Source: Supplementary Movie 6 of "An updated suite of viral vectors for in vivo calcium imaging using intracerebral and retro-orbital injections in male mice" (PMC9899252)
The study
The authors deliver genetically encoded calcium sensors to the mouse brain with PHP.eB AAVs, either into the bloodstream behind the eye or directly into the cortex, and compare sensor versions by imaging through a cranial window.

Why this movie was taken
It is an example of neurons in primary visual cortex (V1) expressing Ribo-jGCaMP8m after an intracerebral injection, like Movie 5 but at higher optical zoom. jGCaMP8m is a green sensor, brighter when calcium rises, driven by the synapsin promoter; the RPL10a (Ribo) tag tethers it to ribosomes and is intended to target it to the cell body. In vivo two-photon imaging, single greyscale panel, in awake, head-fixed mice on a running wheel. Recording was at 30.9 Hz, with the video averaged across 20 frames. No clock or scale bar is visible in the supplied frames. Depth, weeks after injection, and whether visual stimuli were shown are not stated for this movie.

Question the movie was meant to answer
Where is the sensor's signal seen in the tissue, and does the brightness of individual neurons change over time?

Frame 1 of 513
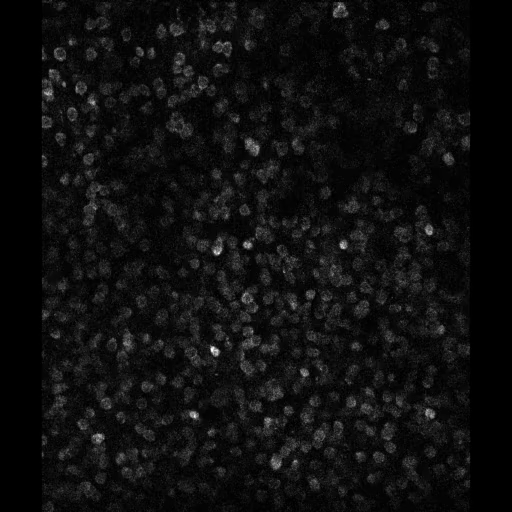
These are cortical neurons in V1 of an awake mouse, hundreds of them making Ribo-jGCaMP8m from the synapsin promoter. When a neuron spikes, voltage-gated channels let calcium into its soma; calcium binds the sensor's calmodulin domain and the linked GFP brightens, until pumps and exchangers clear the calcium and the signal falls. The RPL10a tag ties the sensor to ribosomes, which are concentrated in the cytoplasm of the cell body, so little should reach the axons and dendrites that fill the space between somata.

The frame fits that targeting: signal sits in compact, rounded cell bodies, and many in the close-up are rings around a dimmer centre, as expected if the sensor largely stays out of the nucleus. The surrounding neuropil is dark, with few traceable processes; some larger dark gaps are probably blood vessels.

Most neurons are dim, consistent with low resting calcium, while a scattered few are much brighter. Those few may be firing, but a single frame cannot separate activity from high expression or chronically raised calcium. Only brightness that rises and falls in the same soma will do that, and averaging 20 frames (about 0.65 s) will blend individual spikes into slower changes.

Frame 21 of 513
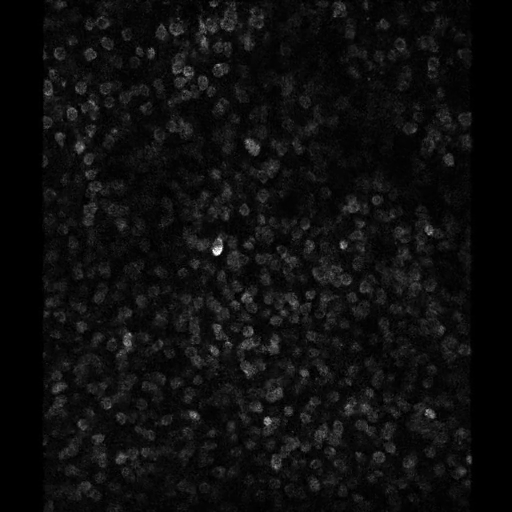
Individual neurons are now showing separate calcium transients, settling part of the question the first frame left open. The brightest soma at the start, left of centre, fades to about half its signal, as does another bright one below it more modestly. These neurons had probably just fired and are now clearing calcium, so their brightness was not simply high expression. Meanwhile a neuron in the upper part of the close-up dips slightly, then brightens strongly, probably as a burst of spikes brings in calcium faster than it is cleared. A soma near the first fading cell completes a rise and fall within the interval.

Because neurons rise while others nearby fall, a field-wide change in illumination cannot explain these events. In the last few frames, however, faint outlines begin to change across the whole field, with some cells sharpening and others blurring together, so the tissue is probably moving to a slightly different depth. A compact soma lower down that brightens only at the end may simply be coming into focus; the earlier rises and falls began before this. The signal stays in somata, with no obvious spread into neuropil. Most neurons remain dim, consistent with sparse firing; what drives the active ones is not shown.

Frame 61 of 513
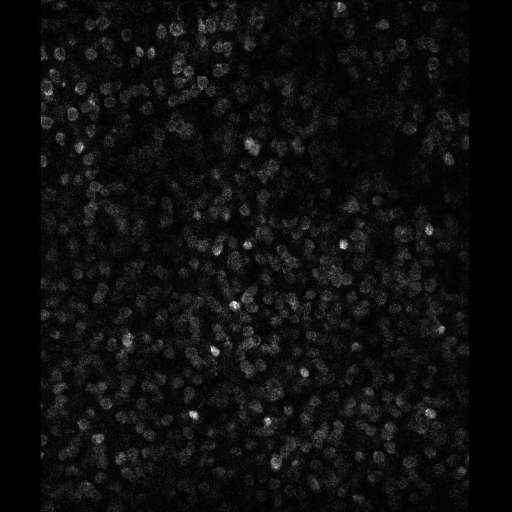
Individual neurons keep taking up and clearing calcium while the tissue sits at a slightly different depth for most of the interval, probably because the brain moved, and then returns. Faint outlines change together across the field: many cells brighten by roughly a third while others dim, and the earlier pattern is nearly restored by the end. The compact soma in the lower middle and a neuron near the left edge brighten and dim with this change, so refocusing explains them at least as well as spiking.

Other cells do not follow the depth. The large soma that dominated the previous frame drops to about half early on, holds, then fades further while staying outlined, so calcium clearance is the better explanation. Three scattered somata flare and fade within the first half, and late in the interval two somata below the first large one brighten, one abruptly to about three times its earlier signal and the other more gradually. Most neighbours stay dim, which suggests sparse, staggered firing, probably a brief burst in each cell.

The brightest late cells look filled rather than ring-like, perhaps because the plane cuts them off-centre or sensor has entered their nuclei.

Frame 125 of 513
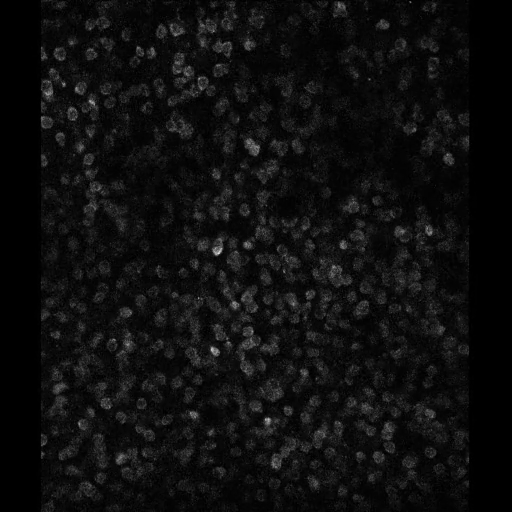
The neurons active at the start mostly go quiet, and one neuron takes over as the most active. The bright soma left of the field's centre drops to near baseline early, so calcium clearance is outpacing entry there. Another below and to its right also dims, but it does so as the optical plane finishes returning to its original depth, so loss of focus could account for part of that. Above them, an oval soma brightens progressively over most of the interval, peaks late, then begins to fade. Its rise lasts far longer than the brief flares elsewhere, so repeated spiking probably keeps renewing its calcium. At its peak the signal is strongest along one side around a dimmer centre, supporting largely cytoplasmic, nucleus-sparing sensor even in a highly active cell.

A large, usually dim soma in the lower middle roughly doubles its signal and fades mid-interval. The surrounding tissue stays in register and at a steady depth as it does so, favouring calcium over movement. A soma lower left dims, recovers briefly and dims again, suggesting renewed firing.

One compact, filled soma stays bright throughout, so sustained firing, high expression or chronically raised calcium all remain possible there.

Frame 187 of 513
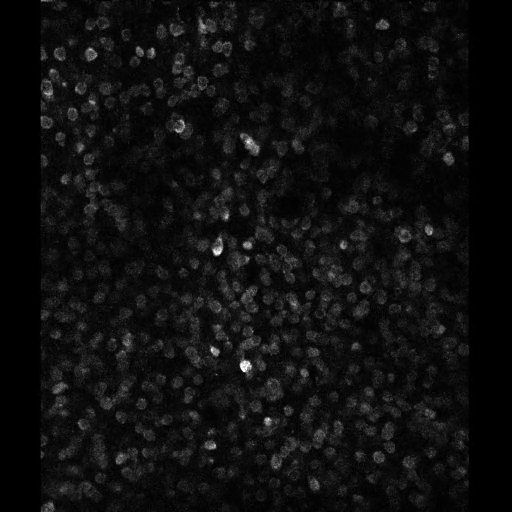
Sparse firing keeps moving through the population, ending with a neuron that goes from near-resting to the brightest in the field. That soma, left of centre in the close-up, is dim until late and then brightens abruptly to about four times its earlier signal, probably because a strong burst brings calcium in. Its neighbours barely change, so movement or a lighting change is unlikely.

Earlier, a soma on the right of the close-up and two adjacent ones below brighten together. One of the pair quickly goes quiet, while its partner and the right-hand cell dim and then brighten again before fading. Renewed firing probably explains this, because the tissue stays in register and at a steady depth, and the whole field dims only slightly. Shared input could make these cells coincide, but so could chance.

The oval soma left of centre does not continue its fade: it stays bright throughout, consistent with sustained spiking or persistently raised calcium. Late signal also rises in a ring-like soma farther up and to the left, with its centre still dim, so its sensor remains mainly cytoplasmic.

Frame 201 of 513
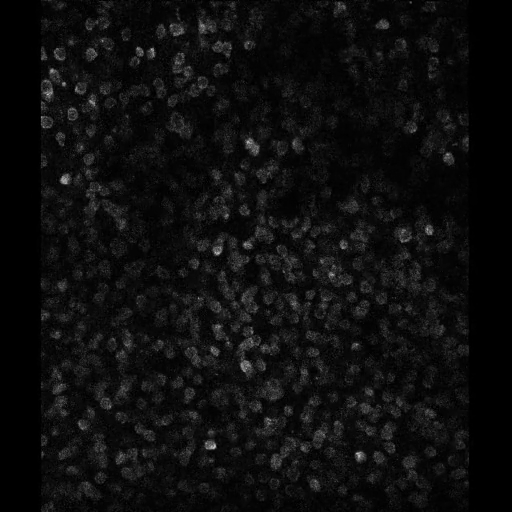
Calcium clearance now dominates in the most active neurons, while a few others begin new transients. The soma that had just surged to become the brightest in the field fades progressively to about half its peak, still clearly outlined, so calcium extrusion and buffering after its burst explain this better than loss of focus. The ring-like soma in the upper left fades early, and the long-active oval soma finally dims too. The whole field also darkens slightly, by under a tenth, far less than these cells do.

A compact soma in the lower part of the field brightens, peaks mid-interval and partly declines, while a ring-like neuron at right rises and falls with its centre still dim. Late on, one soma near the left edge and another at lower right switch on, despite the general dimming, so calcium entry is likely.

The shortest rises and falls in the movie are all similar in length and nearly symmetrical, as averaging would make them, so their true durations cannot be read here.

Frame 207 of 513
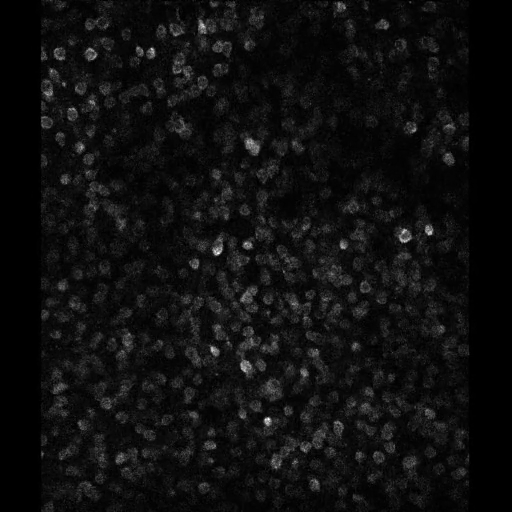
Activity changes hands again just as the tissue begins moving to a different depth. The two somata that had just switched on, near the left edge and at lower right, both lose about two-fifths of their signal, as does the compact soma low in the field that was already declining. They dim but remain visible, consistent with short-lived calcium rises followed by extrusion and buffering.

Meanwhile a previously dim soma low in the close-up doubles its brightness and becomes one of the brightest cells. Faint outlines across the field begin changing with it, as they did when this same cell brightened early in the movie, so it is probably coming into focus rather than simply starting to spike.

The ring-like neuron at right, which had risen and fallen earlier, brightens again with its centre still dim, so the sensor remains mainly cytoplasmic during renewed calcium entry. A soma at the close-up's upper left also brightens. Neither cell brightened during the earlier change of depth, which favours calcium in them. The smooth ramps may partly reflect averaging, and cannot be read as true calcium kinetics.

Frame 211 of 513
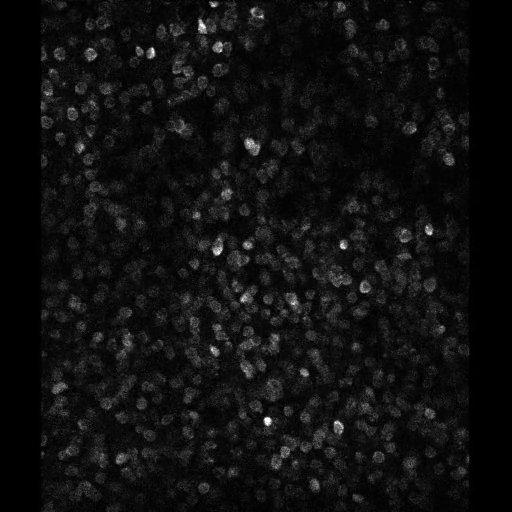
A new set of neurons brightens as earlier ones clear calcium, but the tissue is changing depth at the same time, so only some of these rises can be read as activity. In the lower right of the close-up, a modestly lit soma brightens step by step into one of the brightest there, probably because new spikes are bringing in calcium: it also lit up earlier, when the depth was steady. Its signal is a bright rim around a dimmer centre, so the sensor still largely spares the nucleus as calcium rises. One soma near the top of the field nearly doubles and is probably also firing. A soma in the upper middle and several others at the top rise too, but cells of this group brighten together as outlines change across the field, so refocusing could explain them.

The ring-like neuron at right, which had reactivated, now dims markedly, and a bright soma left of centre in the close-up loses about a third of its signal. Both remain outlined, favouring calcium removal over loss of the cells from view.

The compact filled soma low in the close-up brightens further, in step with the change of depth. Its rise therefore does not show that calcium is changing there.

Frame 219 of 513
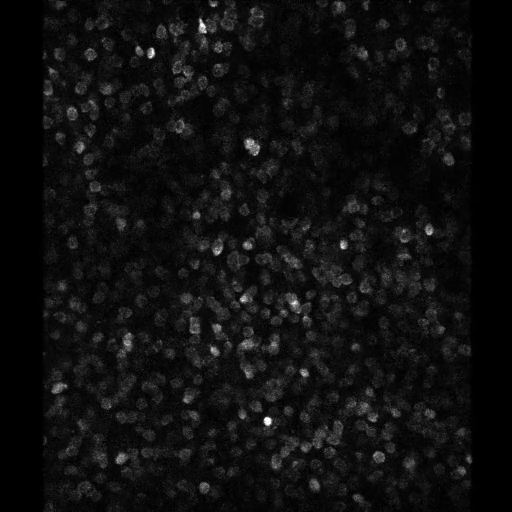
Calcium clearance dominates in the neurons that were most recently active. The soma at the lower right of the close-up, which had just become one of the brightest, loses more than half its signal, and its rim of cytoplasmic sensor ends near the level of its neighbours. The ring-like neuron at right ends dimmer than its recent peak, and several somata near the top of the field also fall back, consistent with brief rises followed by extrusion and buffering.

The brain is also still moving: the imaged field shifts sideways by a fraction of a cell width, a blocky soma at the close-up's left edge sharpens and a large pale one loses definition. The same outlines appeared during the first change of depth, so the plane has probably reached that level again, which could exaggerate some changes. However, the lower-right soma dims while many cells that favour this depth brighten, favouring a real calcium fall there.

One soma near the close-up's lower-right corner brightens modestly, possibly with new spiking. The compact filled soma remains bright throughout, as it does whenever the plane is at this depth, so its brightness mainly says that it is in focus. The paired somata above the close-up also stay bright, with high calcium or strong expression still possible.

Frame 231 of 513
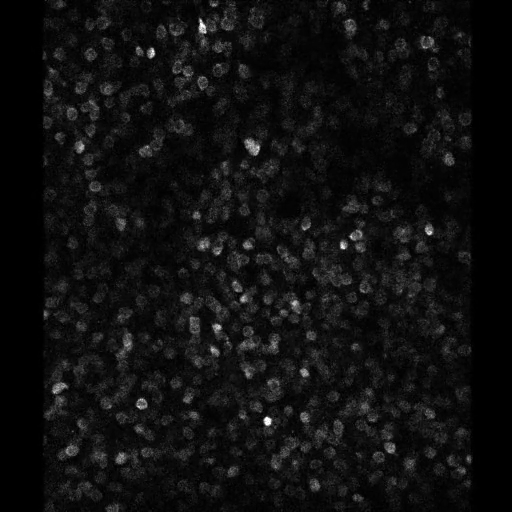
Several scattered neurons begin taking up calcium in the second half of the interval, as others finish clearing it. A dim soma at lower left becomes a bright ring, another near the compact filled soma brightens steadily, and one beside the bright cell at the close-up's upper right switches on late. Others rise in the upper right and lower right of the field. New spiking is the likely cause, and the distance between these cells suggests neither local spread nor one tight cluster. Shared input is possible, but so is chance.

One soma at the close-up's left brightens to a mid-interval peak, then dims, completing a transient. An oval soma at the close-up's upper left and two near the bottom of the field fade, consistent with calcium extrusion.

Several faint outlines change midway, so a small focus shift may explain some weaker rises and losses. It less easily explains the strongest rises, which continue afterward. The lower-left ring's dim centre again fits mainly cytoplasmic sensor, while the compact soma and the paired somata stay bright.

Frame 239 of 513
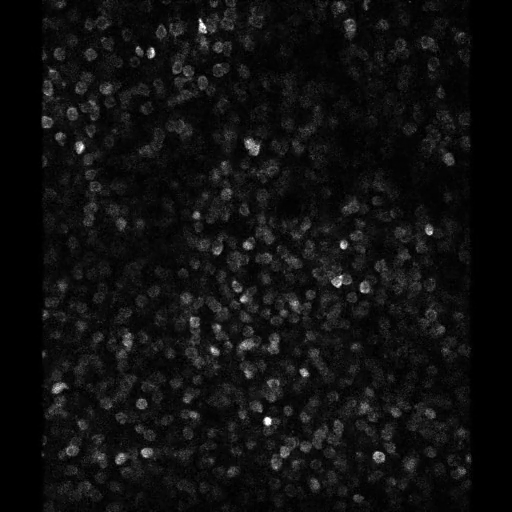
Two nearby neurons in the upper right of the close-up take up calcium one after the other, while several of the previously active cells clear theirs. The right-hand soma brightens first, peaks mid-interval and eases slightly. The one to its left rises only late, ending among the brightest there, while the cell touching it stays dim. New spiking is the likely cause, and the contrast between touching somata shows that the rise is cell-specific. Shared input could explain the sequence, but so could chance.

An elongated soma lower in the close-up completes a modest rise and fall, and a soma just below the close-up brightens late. The lower-left ring fades, as does the cell that had switched on beside the bright upper-right soma, consistent with calcium extrusion after brief activity.

The "blocky soma" at the close-up's left edge may really be two stacked cells, since its upper part rounds up while the lower part fades; a small focus shift could also contribute. The compact filled soma stays bright.

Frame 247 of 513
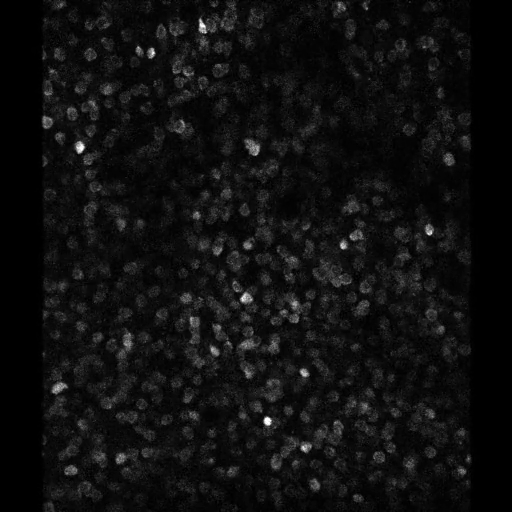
Calcium clearance takes over in the two neurons at the close-up's upper right that had just fired in turn. Both fade over the first half, the later-rising one losing most of its signal, and the ring-like soma at the lower-right corner also declines steadily. All three remain outlined and were already dimming before faint neighbours changed shape midway, so extrusion and buffering explain this better than a focus shift.

Other neurons are now taking up calcium, probably through new spiking. A soma low in the close-up brightens by mid-interval, peaks and eases slightly, while the cell to its left fades. A small soma at the upper left climbs later and stays bright, and two cells to its right and slightly below rise modestly near the end. A soma just above the close-up and another at the field's lower left also brighten.

These scattered, opposite changes again fit staggered activity. The compact filled soma stays bright throughout, still leaving sustained calcium and high expression unresolved there.

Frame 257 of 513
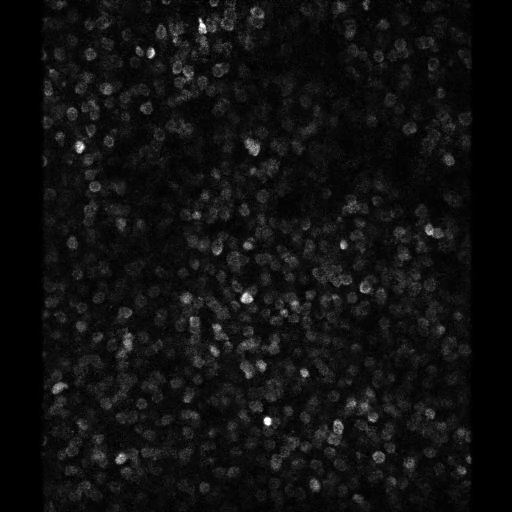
Calcium is cleared from several recently active neurons while a new scattered set takes it up. The soma low in the close-up that had just peaked fades and ends well below half its level, close to its neighbours, and cells near the left edge and at the field's lower left also dim, as expected from extrusion and buffering.

The strongest signal in the interval builds in a soma near the middle of the field that was already rising: it brightens further by about a third, peaks late and eases, probably through continued spiking. A soma at the close-up's upper right brightens by mid-interval and stays up. Its bright rim around a dimmer centre again fits cytoplasmic, nucleus-sparing sensor. An oval ring-like soma at lower right brightens too, and a small cell left of centre then appears beside one that was already lit. Two cells on the right side rise only at the end, as does the neighbour of a persistently bright soma beyond the close-up. New spiking is the likely cause.

The field edge shifts slightly, so a small focus change could help reveal the small cell. The compact filled soma stays bright, as expected while the plane stays at this depth.

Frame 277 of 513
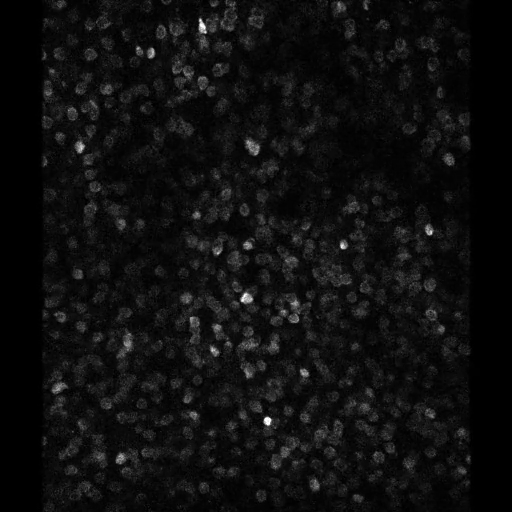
Renewed calcium entry follows clearance in one neuron, while the wider active set keeps turning over. The bright soma at the close-up's left edge loses nearly half its signal early, stays low through the middle and recovers almost fully near the end, probably through new spiking. Its outline looks elongated while dim because a touching neighbour then contributes a comparable share of the light.

The nucleus-sparing ring that had lit up in the upper close-up loses its signal within the first few frames, whereas the oval one at lower right fades more gradually. A small cluster above that oval brightens briefly, then falls back. The neighbour of the persistently bright soma at the right also goes quiet, consistent with calcium extrusion in each.

Meanwhile a soma near the close-up's right edge and another at the field's left edge brighten by mid-interval and then ease. Two more ring-like cells emerge only at the end. These staggered changes favour cell-specific activity, and the depth is nearly steady throughout, so refocusing is a weak explanation. The compact filled soma remains bright at this same depth.

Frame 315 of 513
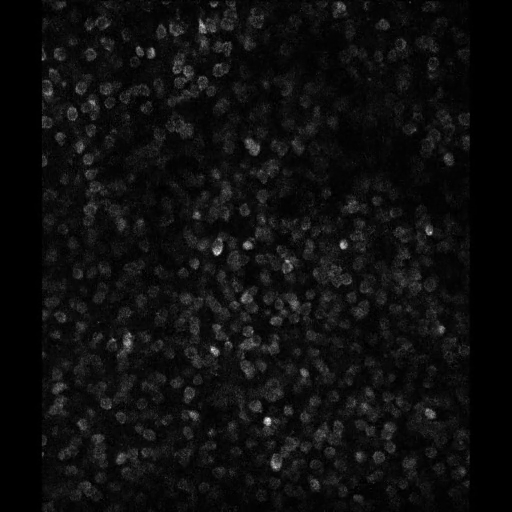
Several neighbouring neurons briefly take up calcium, then activity passes to one cell, and late in the interval the tissue starts returning to its original depth. Early on, four somata in the upper and middle close-up brighten nearly together, each to about twice its signal or more, probably through new spiking; the two on the right fade first, the other two more gradually. Depth is steady then, so shared input or chance explains the alignment better than movement. An oval soma beside one of them climbs from mid-interval to about twice its level, peaks, and begins to dim. Its bright rim, strongest at one end, surrounds a dimmer centre, so sensor still largely spares the nucleus.

The brightest soma lower in the close-up stays active while its neighbour flares at mid-interval, then both decline, as expected from calcium clearance. A soma near the bottom of the field brightens and remains up.

The compact filled soma and the bright cell at the top finally dim late. They do so as faint outlines across the field revert toward those seen before the change of depth, so both are probably leaving the plane. This dimming therefore says little about whether calcium or high expression made the compact soma bright.

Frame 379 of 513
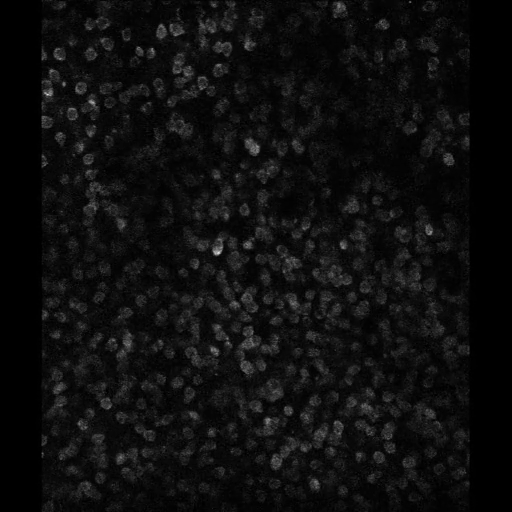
The population looks quieter, partly because several neurons clear calcium and partly because the tissue finishes returning to its original depth, with one clear new transient standing out. The compact, very bright soma low in the close-up dims early along with other cells that were bright only at the previous depth, so loss of focus probably explains it. A small soma at left and a bright one just below the close-up lose about half their signal, although they do not follow depth in this way, consistent with extrusion and buffering after activity.

A soma near the middle flares modestly, then settles. Above it, another brightens from mid-interval to more than twice its signal, becomes one of the brightest cells, and falls back near its neighbours' level by the end. New spiking probably drove this rise, because by then the tissue is in register and at a steady depth, while adjacent somata change little. Even at its peak the centre stays dimmer than the rim, so the sensor still largely spares the nucleus.

The oval soma at the close-up's upper left remains bright despite small fluctuations; repeated spiking, chronically high calcium or strong expression could each explain that.

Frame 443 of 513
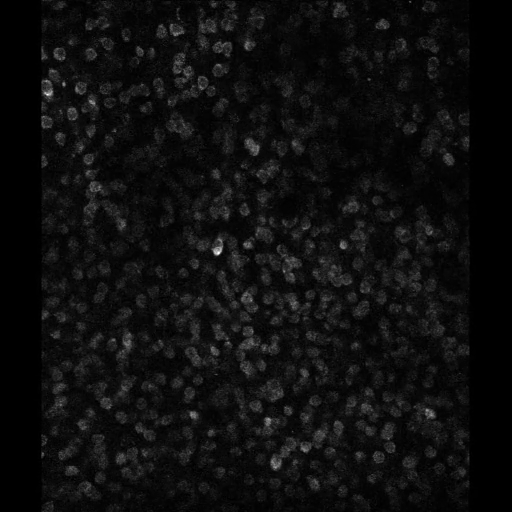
Brief, scattered calcium rises resume in a mostly quiet population, each probably driven by spiking in that cell. A soma at the close-up's left edge brightens early, holds briefly and is back near baseline by mid-interval, while one near the lower-left corner brightens and fades sooner. A third, at the close-up's right, climbs more slowly, reaches a peak past mid-interval, then dims. The tissue stays in register and at a steady depth throughout, favouring calcium over movement for all three.

Late on, a small soma in the right half of the close-up and two close together just beyond its lower-right corner flare, then ease. Shared input or chance could align them. Another at the field's lower right is bright only at the end, whereas one near the right edge fades as calcium is cleared.

The brightest soma, at the close-up's upper right, persists. Its signal is concentrated at one end, perhaps where cytoplasm is thickest beside the nucleus; whether calcium or high expression sustains it remains open.

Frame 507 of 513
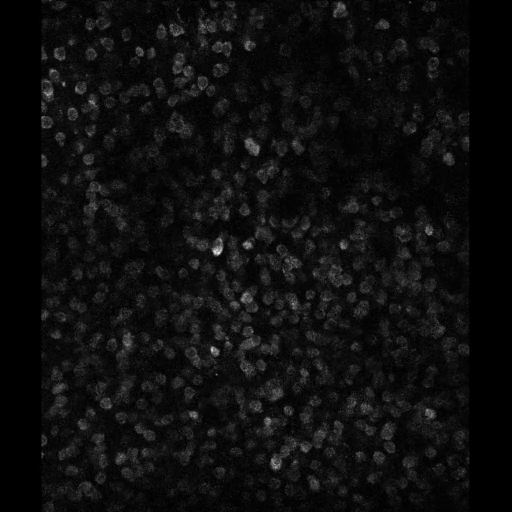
Some neurons now take up calcium, clear it and take it up again, so renewed firing by the same cells shapes this interval more than recruitment of a new set. A ring-like soma in the upper left of the close-up brightens early, fades, then brightens a second time, to about twice its resting signal, before easing. Its rim stays brighter than its centre, so the sensor remains mainly cytoplasmic. A soma at the close-up's lower edge flares early, falls to its neighbours' level, flares again to the same height and fades. New spiking probably drove each rise: the tissue stays in register and at a steady depth throughout, so neither movement nor focus is a good explanation.

A compact soma at left fluctuates but ends brighter, possibly with repeated activity. At the field's left edge, a bright cell ends dimmer, consistent with calcium extrusion.

The brightest soma, now at the close-up's upper left, still persists, its cause unresolved. Most neighbours change little and neuropil stays dark, again fitting sparse somatic signals.

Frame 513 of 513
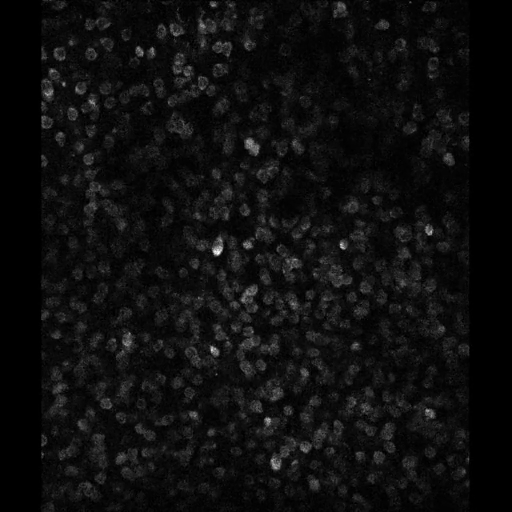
The population is mostly quiet in these last frames, but one neuron begins a new calcium transient. In the upper left of the close-up, a rounded soma that had just been active keeps fading slightly while the cell touching its upper right, until now barely visible, more than doubles its signal within about four frames, so the two come to look like an elongated pair. The tissue stays in register and faint outlines elsewhere barely change, and this neighbour has flared briefly before at a steady depth, so spiking in that cell explains it better than a change of depth or calcium passing between cells. A small soma at the close-up's right also brightens by about half late; weak spiking and a slight focus drift are both possible.

The brightest soma persists, its signal strongest at its lower end, and sustained calcium or high expression remains unresolved there. The movie as a whole shows sensor mainly in cell bodies, often sparing nuclei, with dark neuropil. Individual neurons' brightness does change over time, most convincingly where the tissue held a steady depth and neighbours stayed steady or changed oppositely.

